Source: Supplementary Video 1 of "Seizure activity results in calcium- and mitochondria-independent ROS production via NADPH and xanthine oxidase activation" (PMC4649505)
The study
The authors use live imaging of rat neocortical cultures, containing both neurons and glia (prepared from newborn pups, 12–21 days in vitro), to study reactive oxygen species and cell death in culture models of seizure-like activity. The main model is bathing the cells in a salt solution from which magnesium has been left out.

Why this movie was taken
It belongs to the basic description of the low magnesium model and is cited with the intracellular calcium recordings. It is one panel, 512 by 512 pixels, in green on black. Green is taken to be a calcium indicator dye loaded into the cells. The text cites the video alongside fura-2 recordings, but the green single-channel look suggests Fluo-4, so the dye is unsure. The authors told neurons from glia by smooth rounded cell bodies and distinct processes in phase contrast. No clock or scale bar is visible in the two frames seen; the frame interval of this file and the moment of solution change are not stated.

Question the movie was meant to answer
How does intracellular calcium behave over time in these cells in the low magnesium model, and how do individual cells compare with each other?

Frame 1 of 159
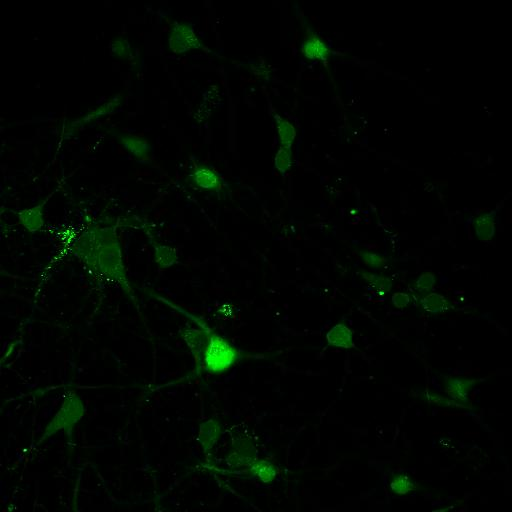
This is a rat cortical network of neurons growing among glia, loaded with a calcium indicator (probably Fluo-4) that brightens as cytosolic calcium rises. Neurons at rest hold calcium near 100 nM by pumping it out or into the endoplasmic reticulum, with mitochondria buffering large loads. During firing, calcium enters through voltage-gated channels and NMDA receptors. Extracellular magnesium normally plugs NMDA receptors near resting potential. Removing it lets glutamate open them more easily, and in other cultures and slices recurrent excitation then grows into synchronized, seizure-like bursts. The movie asks whether calcium here rises in shared pulses or cell by cell, and whether each cell recovers.

Most cells now look quiet: their somata are evenly dim, including the large one with a discernible nuclear region, and their tapering processes are faint. One neuron-like cell, with thick dendrite-like processes, is far brighter than the dim cell touching it, and a few other compact somata are moderately bright. These may hold more calcium, or simply more dye, since a single-wavelength intensity cannot separate the two. The bright puncta along one process are probably dye trapped in organelles or debris. One frame cannot show whether magnesium has already been removed, so this is a provisional baseline.

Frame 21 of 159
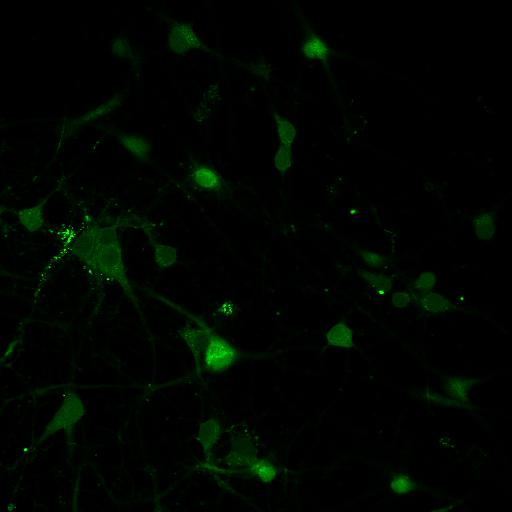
The brightest neuron-like cell is probably clearing calcium from its cytosol. Its soma loses about a quarter of its signal, mostly within the first several frames and then more slowly, and its thick dendrite-like processes fade with it. Most other cells stay close to their starting levels, so bleaching or a drop in illumination across the field is unlikely, though dye leaking from this one cell is possible. This weakens the idea that it was bright only because it held more dye: part of its signal was probably raised calcium, perhaps left over from firing before the recording began. A fast, then slow decline fits plasma-membrane pumps, sodium-calcium exchange and uptake into ER and mitochondria, but the movie cannot separate them.

The soma remains brighter than its neighbours, with brighter patches inside that may be dye held in organelles. Two small neurons of the rounded cluster each flicker once, one near frame 11 and another at 20-21, by roughly half of their resting signal and for only a few frames. These look like isolated firing. No shared calcium pulse has appeared, so the network shows no sign yet of synchronized, seizure-like activity.

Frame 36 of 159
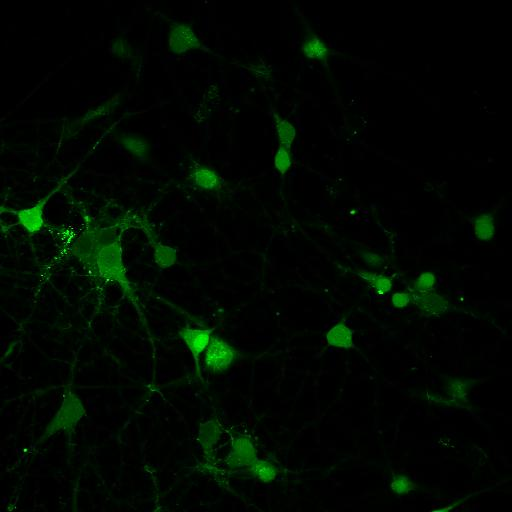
The network is waking up: after a quiet start, neurons raise cytosolic calcium in a quick series of partial events that now involves many of them. A lower neuron flickers at frame 32. The left-edge, front overlapping, pear-shaped and far-right neurons rise at 34, and the triangular neuron, dim until now beside the initially bright cell, fires at 35. By 36 the left-edge neuron, the lower cell of the upper pair and several small rounded somata brighten abruptly. A mesh of fine neurites lights up with them, as expected if depolarization drives calcium entry through voltage-gated channels and unblocked NMDA receptors.

The response is selective. The pear-shaped cell has already fallen back, and the initially bright cell and the diffuse upper somata do not change; they may be glia or weakly connected neurons. The large soma from the first note now looks like at least two overlapping cells, because only one part, with its long dendrite, brightens.

The field jumps out of focus for less than one frame, over the lower part of frame 28 and the upper part of 29, so each image is built line by line from top to bottom. A clump of debris is swept away at the same time, which fits fluid being exchanged. Activity starts three or four frames later, so magnesium removal is a plausible but unproven trigger.

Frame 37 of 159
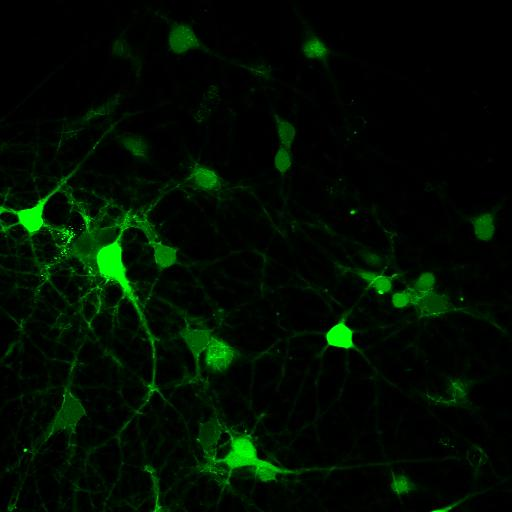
A subset of neurons now takes up a large calcium load almost simultaneously, the clearest sign so far of synchronized network firing. Within one frame, the front overlapping neuron with the long dendrite, the polygonal neuron, the lower neuron with the long thin process and the left-edge neuron become very bright. Their dendrites brighten along with the somata, which fits depolarization opening calcium channels and NMDA receptors across the whole cell rather than release creeping from one site. The somata look saturated, so their peaks cannot be compared.

Other neurons follow different courses. Three of the small rounded cells, already raised in the last frame, stay raised without a large surge. The triangular neuron, which fired two frames ago, has lost its bright core and fallen most of the way back to rest, although its neighbours are now full. Firing early therefore does not guarantee firing with the main group, perhaps because the cell is briefly refractory or its input is weaker.

The pear-shaped cell and the upper pair have not joined. They lie in the part of each image recorded first, so they may simply have been sampled before the surge. The initially bright, textured cell and the smooth lower-left soma show no rise of their own, although lit neurites now cross them.

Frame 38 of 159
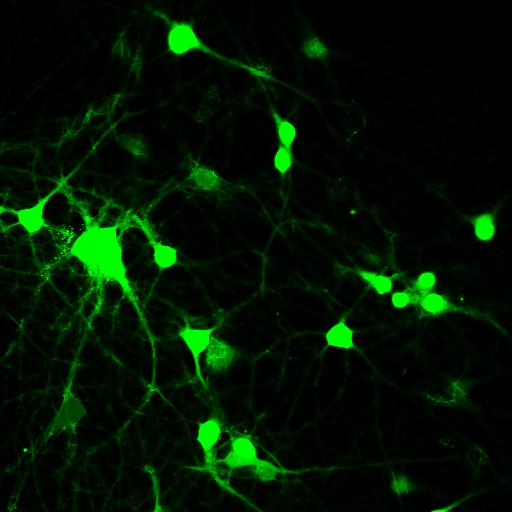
Most of the neuron-like cells have now joined the calcium surge, so the event has grown from a subset into near network-wide recruitment within one more frame. The rest of the large overlapping mass, the small cell beside it, the triangular neuron, the pear-shaped and paired upper cells, the rounded cluster and the far-right cell all jump to apparent saturation, and many of their processes brighten too. The early responders remain bright, so recovery has not clearly begun.

Early and late cells are intermixed: the front overlapping neuron filled a frame before the cells it touches, and one lower neuron before its neighbour. This argues against a slow wave passing from cell to cell, and it cannot come from the top-to-bottom recording, although that could explain why the upper cells looked late. Synaptic excitation probably recruits the later cells, aided by unblocked NMDA receptors if magnesium has been removed, though differing thresholds or calcium buffering could also delay them.

The textured cell touching the triangular neuron is the one that began brightest. It holds its intermediate level without joining, as do several diffuse cells that are probably glia, and the smooth lower-left soma also holds out. The textured cell may be glia or a disconnected neuron.

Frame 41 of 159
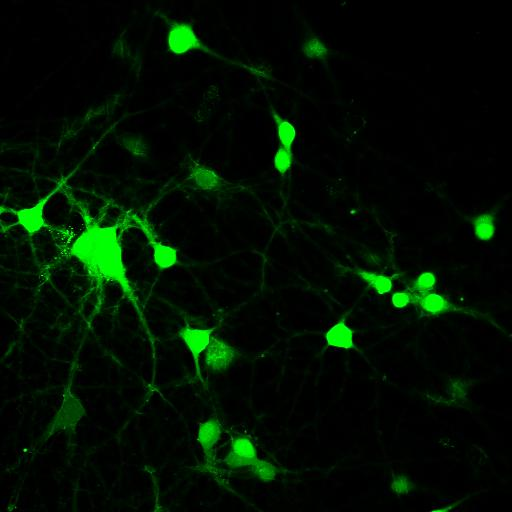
The network is beginning to clear its calcium load, with thin processes recovering before cell bodies. Fine neurites and the pear-shaped neuron's long process fade while most somata stay near saturation. Thin processes have more membrane per volume of cytosol, so pumps and sodium-calcium exchange probably empty them faster. Saturation also hides any early fall in the somata; a boundary reappearing within the large overlapping soma suggests one is starting.

Calcium does not fall smoothly. The lower neurons and their long thin process dim at frame 39, brighten again at 40 and dim once more by 41. The fine neurites across the whole width of the lower field do the same at 40, up to a level line above which nothing brightens. Because each image is recorded from top to bottom, a brief renewed volley late in frame 40 would be caught only there. It was therefore probably broader than the lower cells alone, although saturation hides it in most other somata. Calcium in thin processes can thus fall and be reloaded quickly.

The initially bright, textured cell and the smooth lower-left soma show no clear response.

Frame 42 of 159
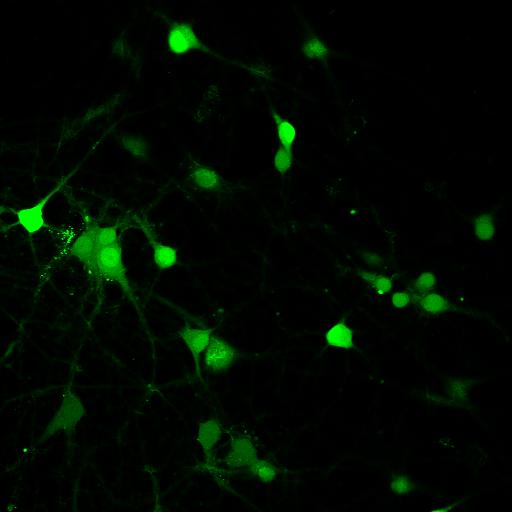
Most neurons now clear the bulk of their somatic calcium within a single frame, so the burst has probably ended and removal is outpacing entry. The overlapping somata, the triangular neuron, the far-right cell and the rounded cluster drop out of saturation together as the fine neurites fade, although saturation had hidden when their decline began.

As the cytosol dims, round, probably nuclear regions remain brighter in several somata. Nuclear calcium must largely leave through nuclear pores before pumps can remove it, so it may lag, but these dyes also often fluoresce more strongly in nuclei. In hippocampal neurons the nuclear envelope does not measurably slow calcium (PMC1950097), which favours the dye. Three such regions suggest that the overlapping mass holds three cells rather than two.

Recovery varies: the left-edge neuron still looks saturated, the polygonal and pear-shaped neurons fade only slightly, and one cell of the upper pair stays bright while its partner dims.

The initially bright, textured cell beside the triangular neuron does not brighten as the neurons recover; it loses a little signal as the lit neurites over it fade. There is no sign of a delayed astrocytic response to released glutamate in this cell.

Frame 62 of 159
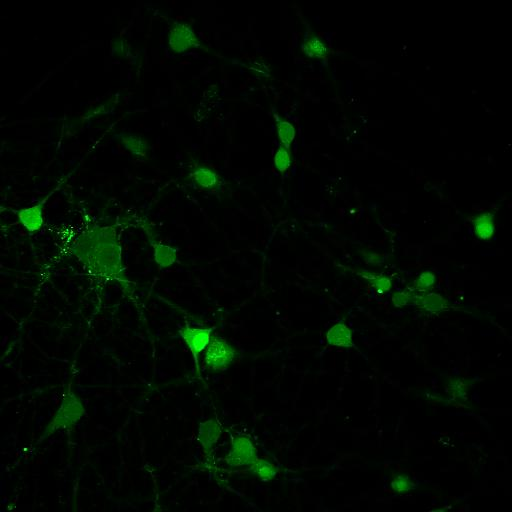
The network recovers from its large burst, then fires again in a string of smaller, partial events. Most neurons shed the bulk of their calcium within about three frames and the rest over ten or more, and the overlapping somata fall to a low, even level. Their nuclear contrast nearly disappears, so the bright nuclei seen earlier reflected raised calcium rather than a fixed dye difference.

The pear-shaped neuron reloads first at frame 48, before cells recorded later in the same image, so it truly leads. By 49 the left-edge and polygonal neurons reload strongly and the far-right cell, upper pair and rounded cluster weakly. Smaller rises follow around 51-52, 57 and 60, involving the pear-shaped, triangular, left-edge or far-right neurons in turn. At 62 the triangular neuron, far-right cell, left-edge neuron and one lower neuron lead a stronger rise, with the lower upper-pair cell and parts of the rounded cluster.

Different neurons therefore dominate successive events, probably because synaptic drive and excitability vary. The left-edge neuron falls well below saturation between events but not to its first level. The triangular neuron's core is bright in the first frame of its rise, as it was at 35, so the core need not mean that the cytosol is already clearing. The initially bright, textured cell stays steady.

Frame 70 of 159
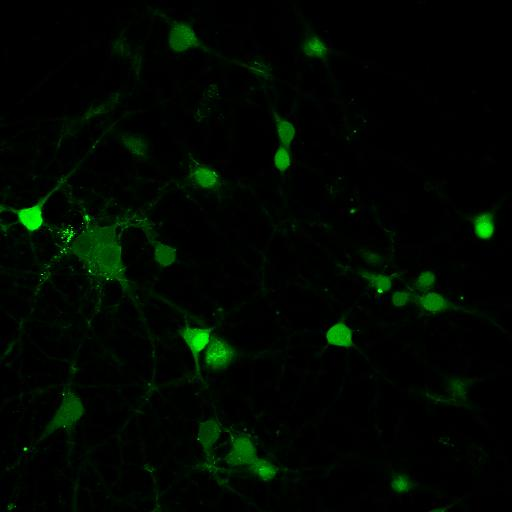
The network now fires in a rapid run of partial bursts, and its neurons mostly recover between them. The triangular and far-right neurons empty within a frame of the last peak, while the left-edge neuron clears over a few frames. After a quiet spell, a weaker rise comes at frames 67-68, shared by the triangular, lower and rounded neurons, then by the left-edge and front overlapping neurons and the lower cell of the upper pair, and it fades by 69. At frame 70 the left-edge, triangular, far-right and polygonal neurons surge together, with smaller rises in the lower of the upper pair, one lower neuron and two clustered cells.

Many of the same cells return, so they probably belong to a recurrently connected or especially excitable subset. The overlapping somata have barely responded at 70; their input may not yet have reached threshold, or they may be inhibited.

Fine neurites reappear with these pulses, which fits real calcium entry. The triangular neuron's bright core also comes and goes with its calcium, appearing as soon as the cell fills, so any nuclear lag is brief. Most neurons return close to their earlier quiet level, although the left-edge neuron's low points stay above where it began.

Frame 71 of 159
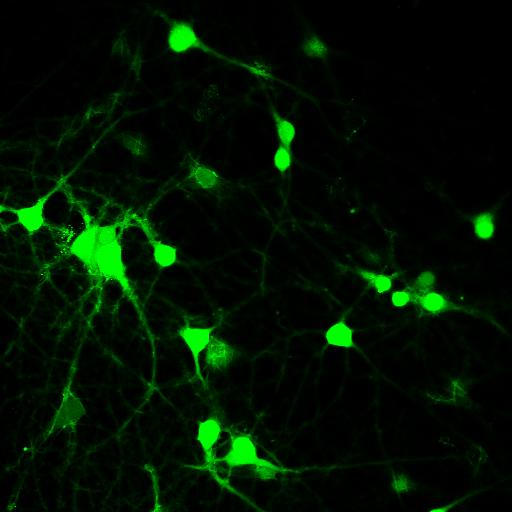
The network has now fired its second near-global burst: within one frame the partial event becomes a large calcium load in most neurons. The overlapping somata and their neighbour, the pear-shaped neuron, the upper pair, most of the rounded cluster and two lower neurons jump to apparent saturation with their dendrites. The left-edge, triangular, far-right and polygonal neurons were already rising, so frame 70 was this burst's leading edge, and the overlapping somata were late rather than excluded.

The left-edge and polygonal neurons are early in both large bursts, whereas the triangular and far-right neurons filled late in the first, after only a weaker early response. Recruitment order is therefore not fixed, as expected if recurrent excitation ignites wherever drive first crosses threshold.

The smooth lower-left soma stays dim although a lit neurite crosses it, and the initially bright, textured cell beside the triangular neuron does not surge. The added texture on both comes from lit neurites running over or under them, not from calcium within the somata.

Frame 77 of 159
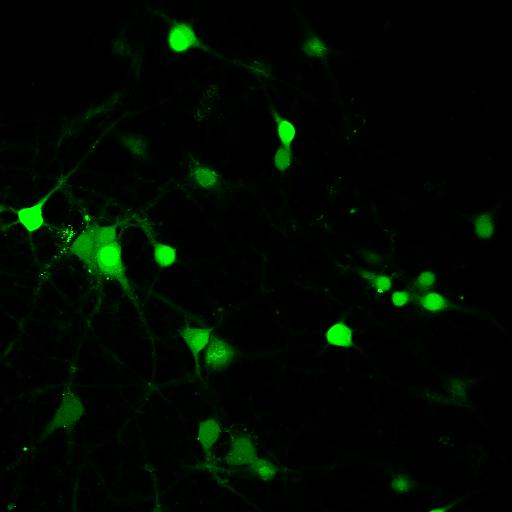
The network holds its burst for about five frames, then most neurons clear their calcium abruptly. The last dim member of the rounded cluster joins by frame 72. The overlapping somata stay near saturation through 75, begin to separate at 76 and drop sharply by 77 as their dendrites fade, so firing has probably stopped for now and extrusion and uptake dominate.

This recovery repeats the first in having one late reload. Neurites and lower neurons dim through 74, then brighten a little at 75, while the upper cells and the far-right neuron are still falling; those regain some signal at 76 as the lower cells fall. Images are recorded from top to bottom, so this offset fits one weak shared volley arriving partway through frame 75 rather than separate firing by the lower neurons.

The left-edge and polygonal neurons and the same upper-pair cell are again slow to clear. That consistency suggests stable differences in calcium buffering, extrusion or continued drive. A round, probably nuclear region again stays brighter than the cytosol in one overlapping soma. The initially bright, textured cell and the smooth lower-left soma show no clear change.

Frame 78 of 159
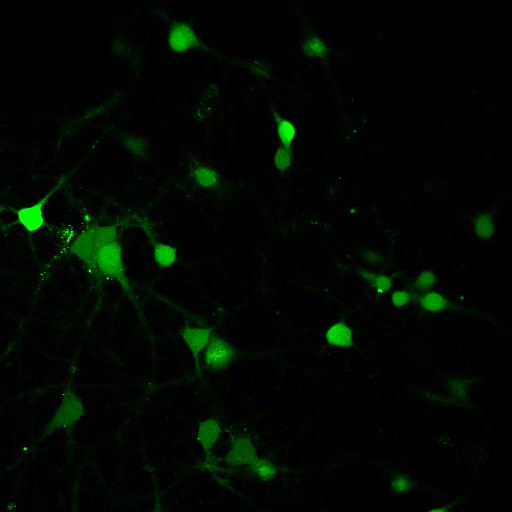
Neurons are finishing recovery from the second large burst, and calcium in their probable nuclear regions now falls toward the level of the surrounding cytosol. In the front overlapping neuron, the round region drops well below saturation in one frame but stays brighter than its cytosol, and the triangular neuron's bright core is almost gone. The other two overlapping cells even out until the boundary between them nearly disappears. Nuclear calcium draining through the pores after the cytosol could explain this. However, the triangular neuron's core was about twice as bright as its cytosol when the cell was filling at frames 62 and 70 as well as when it was emptying at 77, so stronger dye signal in the nucleus explains much of the contrast.

The small neighbouring neuron, the pear-shaped neuron and the rounded cluster also dim. The polygonal neuron now begins to clear visibly, whereas the left-edge neuron still looks saturated and the bright cell of the upper pair fades only slightly. Lower neurons that had already cleared dim only a little more. The initially bright, textured cell stays steady, and no new burst has started.

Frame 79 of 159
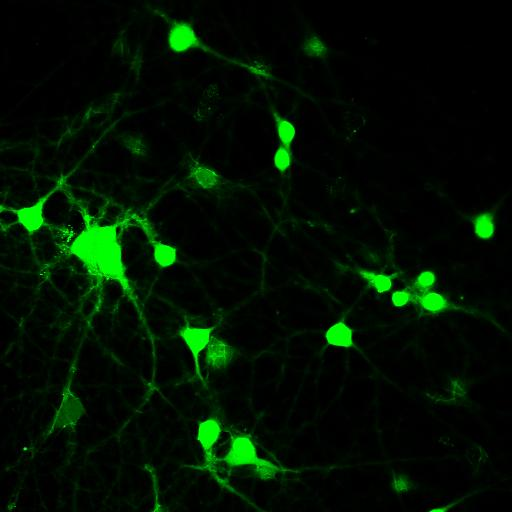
The network fires a third near-global burst before it has fully recovered from the second. The overlapping somata, triangular neuron, pear-shaped neuron, upper pair, rounded cluster, far-right cell and two lower neurons all reload to apparent saturation within one frame, and their dendrites fill with them. Unlike the earlier large bursts, no partial leading edge is caught: usually late cells rise with the rest, so recruitment here is faster than the frame interval.

The pause was only a frame or two, against roughly thirty frames between the first two bursts. Network excitability was therefore still high, probably because unblocked NMDA receptors sustain recurrent drive and outweigh synaptic depression and after-hyperpolarization. The second and third bursts may thus belong to one longer, clustered discharge.

The left-edge and polygonal neurons enter this burst with calcium still raised, so loads could begin to add up. The initially bright, textured cell and the smooth lower-left soma do not join; lit neurites crossing them give them sharper texture.

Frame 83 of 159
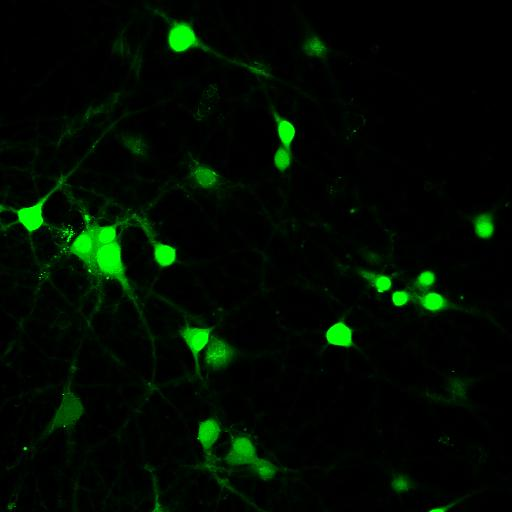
The network now sustains its third large burst by repeated volleys, so calcium dips and refills every frame or two instead of clearing. After about two frames near saturation, the overlapping somata, triangular neuron, far-right cell and lower cell of the upper pair dim at frame 81, refill in part at 82 and dim again at 83. The lower neurons seem out of step, still bright at 81 and dimming from 82. Fine neurites across the whole width of the lower field behave in the same way, and images are recorded from top to bottom. A shared volley late in frame 81, after the upper cells had been recorded, would therefore explain the offset without any split in the circuit. Recurrent excitation probably reignites the network after each brief lull, before synapses tire or calcium-activated potassium channels hold it silent.

Three round, probably nuclear regions stand out from the cytosol in the overlapping mass, supporting the three-cell reading, and the triangular neuron's core returns.

The left-edge and polygonal neurons stay saturated, now joined by the pear-shaped neuron. Saturation hides whether their calcium is adding up from volley to volley. The initially bright, textured cell and smooth lower-left soma show no clear response.

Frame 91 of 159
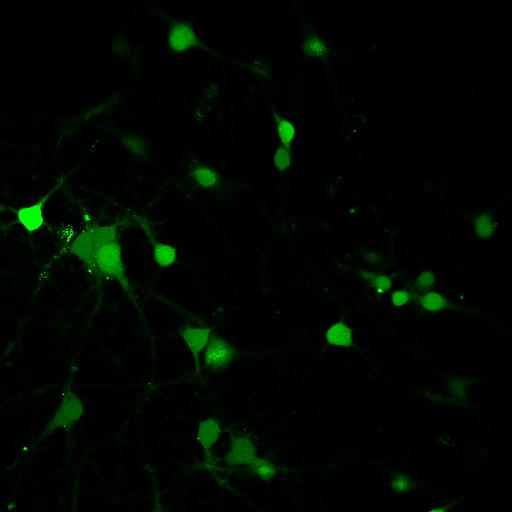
The network extends its third discharge with three more reloads, then falls quiet enough for most neurons to recover. The overlapping somata, triangular neuron, far-right cell and lower upper-pair cell refill at frame 84, dip slightly and refill at 86, dim clearly at 87, refill at 88 and clear by 90-91. Both nearby lower neurons rise with them at 86 and 88, so these volleys are shared. Recurrent excitation probably reignited the circuit repeatedly until synaptic depression or after-hyperpolarization prevailed.

The slow pear-shaped and polygonal neurons finally leave saturation by 91, so repeated loading has not disabled their clearance. Recovery is incomplete, however: most bursting neurons are still two or more times as bright as at the start, though still falling. The left-edge neuron still looks saturated, through stronger entry, slower removal or higher dye loading. Nuclear contrast fades again, lingering mainly in the front overlapping neuron.

The smooth lower-left soma brightens slightly without any pulse, while the initially bright, textured cell loses a little signal. Opposite slow changes in two cells that do not burst fit a small change of focal plane better than calcium, although a slow calcium rise in the smooth soma is not excluded.

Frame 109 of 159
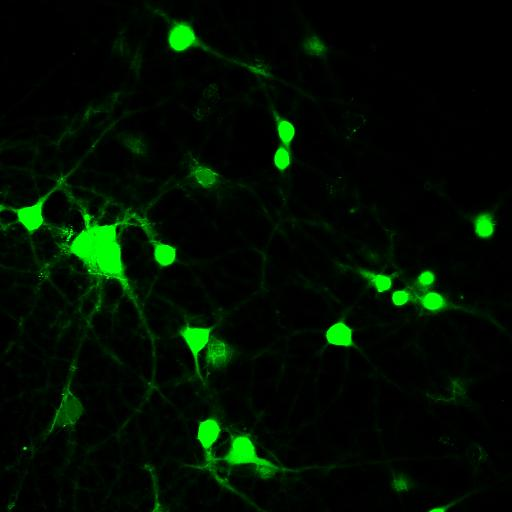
The network rests, then builds into a fourth near-global burst through partial steps. Calcium falls in most neurons until frame 97, but it levels off well above the start: most bursting neurons still shine about two to three times as brightly as before their first event. Cells that never burst have changed far less. This raised floor suggests that entry persists between bursts or that removal is incomplete. In other cultures kept for hours in low magnesium, raised calcium outlasts the seizures (PMC6005175).

A small shared rise starts at 98 and peaks at 99, strongest in the pear-shaped, front overlapping, polygonal and upper upper-pair neurons, then fades by 103, probably because it failed to spread fully. At 105-106 these neurons fire strongly with the middle lower neuron and one clustered cell, while the other two overlapping cells stay low. These rise partly at 107, the network dips at 108, and a new volley first lights the lower field late in 108. By 109 nearly all neurons are saturated with their dendrites lit, so recurrent excitation probably crossed threshold after partial starts.

The left-edge neuron stays near saturation even in the quiet spell. Its clearance may be failing, or it may fire persistently. The initially bright, textured cell and smooth lower-left soma do not join.

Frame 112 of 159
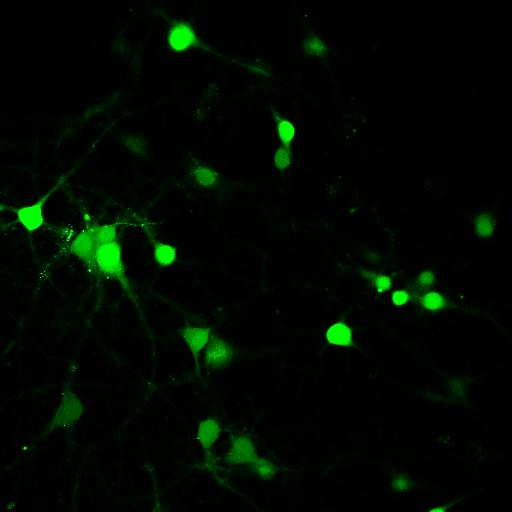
The network is clearing the calcium of its fourth large burst, and most neurons empty steeply within about two frames, so removal now outpaces entry. In the triangular neuron at 111 the cytosol and process have dimmed around a bright, probably nuclear core, and by 112 the core has fallen too. The core is again about twice as bright as the cytosol, as it was when this cell filled in earlier events. It therefore mostly follows the cell's calcium, with stronger nuclear dye signal adding contrast, and a nuclear lag is not required. The overlapping somata separate in the same way, with the front cell's round region staying brightest.

The lower neurons dim slightly ahead of the others at 111, but they are recorded later in each image, so a shared decline would look like this. None of these cells has reloaded so far. The left-edge, polygonal, pear-shaped and bright upper-pair neurons remain high, again the slow group, so cells differ consistently in calcium handling or continued drive.

The initially bright, textured cell and smooth lower-left soma lose texture as the lit neurites crossing them fade, and their own signal barely changes.

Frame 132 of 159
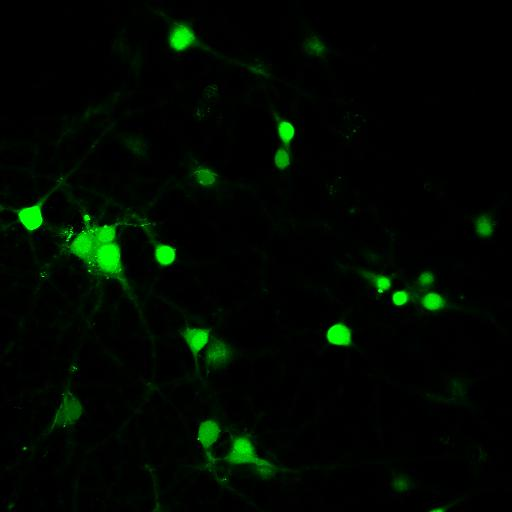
The network keeps reloading without letting all its neurons return to rest. A volley begins partway through frame 114, and by 115 the overlapping somata, triangular neuron, lower neurons, far-right cell and rounded cluster are again strongly loaded, with a mesh of lit neurites. Most dim by 120. Separate volleys then refill the network at 121 and at 124-125, with a dip at 123 between them, and smaller ones follow around 127-129. Frame 112 was therefore a dip within a longer discharge.

The last volleys are weaker: the far-right, triangular and lower neurons no longer saturate. Synaptic depression or after-hyperpolarization may be limiting each one. A small lasting change of focus at 116 also dims fine neurites and cells that do not burst, so fainter neurites alone would not prove weaker firing.

At 132 another small reload is under way. Bright, probably nuclear cores stand out in the triangular and front overlapping neurons as calcium rises, so here they do not signal recovery, and continued firing explains why many cells sit above their frame 120 level. The left-edge neuron stays saturated throughout. The pear-shaped neuron dips at 120 and has refilled, so it can still clear calcium. The initially bright, textured cell and smooth lower-left soma do not join.

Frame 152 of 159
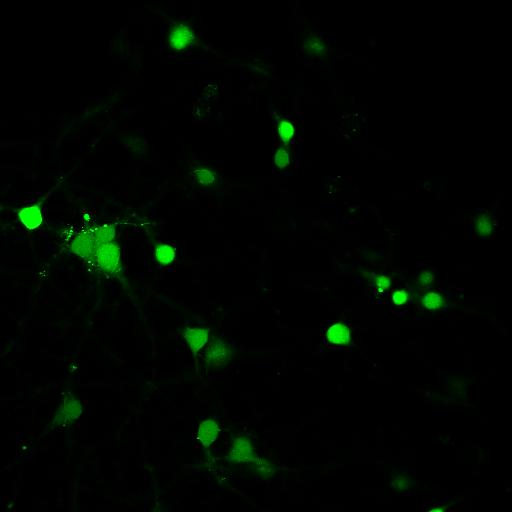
The network recovers from its long discharge, passes through small partial events, and then fires another near-global burst. Most somata fall steeply by frame 135 and reach a low near 142-143, with the overlapping cells, polygonal neuron and bright upper-pair neuron all well below saturation; even the left-edge neuron dims slightly. Removal therefore still works, but the floor again lies about one and a half to four times above the starting signal in the neurons that burst.

The partial events come at 137 and 144-148. They involve mainly the pear-shaped and upper upper-pair neurons, the small neighbour of the overlapping mass and parts of the rounded cluster, with the front overlapping neuron joining strongly at 144 and 147. Some neurons can therefore fire repeatedly without igniting the rest.

At 149 the middle lower neuron and neurites across the lower field light up, and by 150 the overlapping somata, triangular, polygonal and lower neurons are saturated and much of the rest of the network has loaded. The lower cells are recorded last in each image, so they may only be the first sampled in this burst rather than its source. The lower upper-pair cell joins at 151. By 152 most cells are clearing, and their faint neurites fit the tail of a burst.

The initially bright, textured cell remains unresponsive.

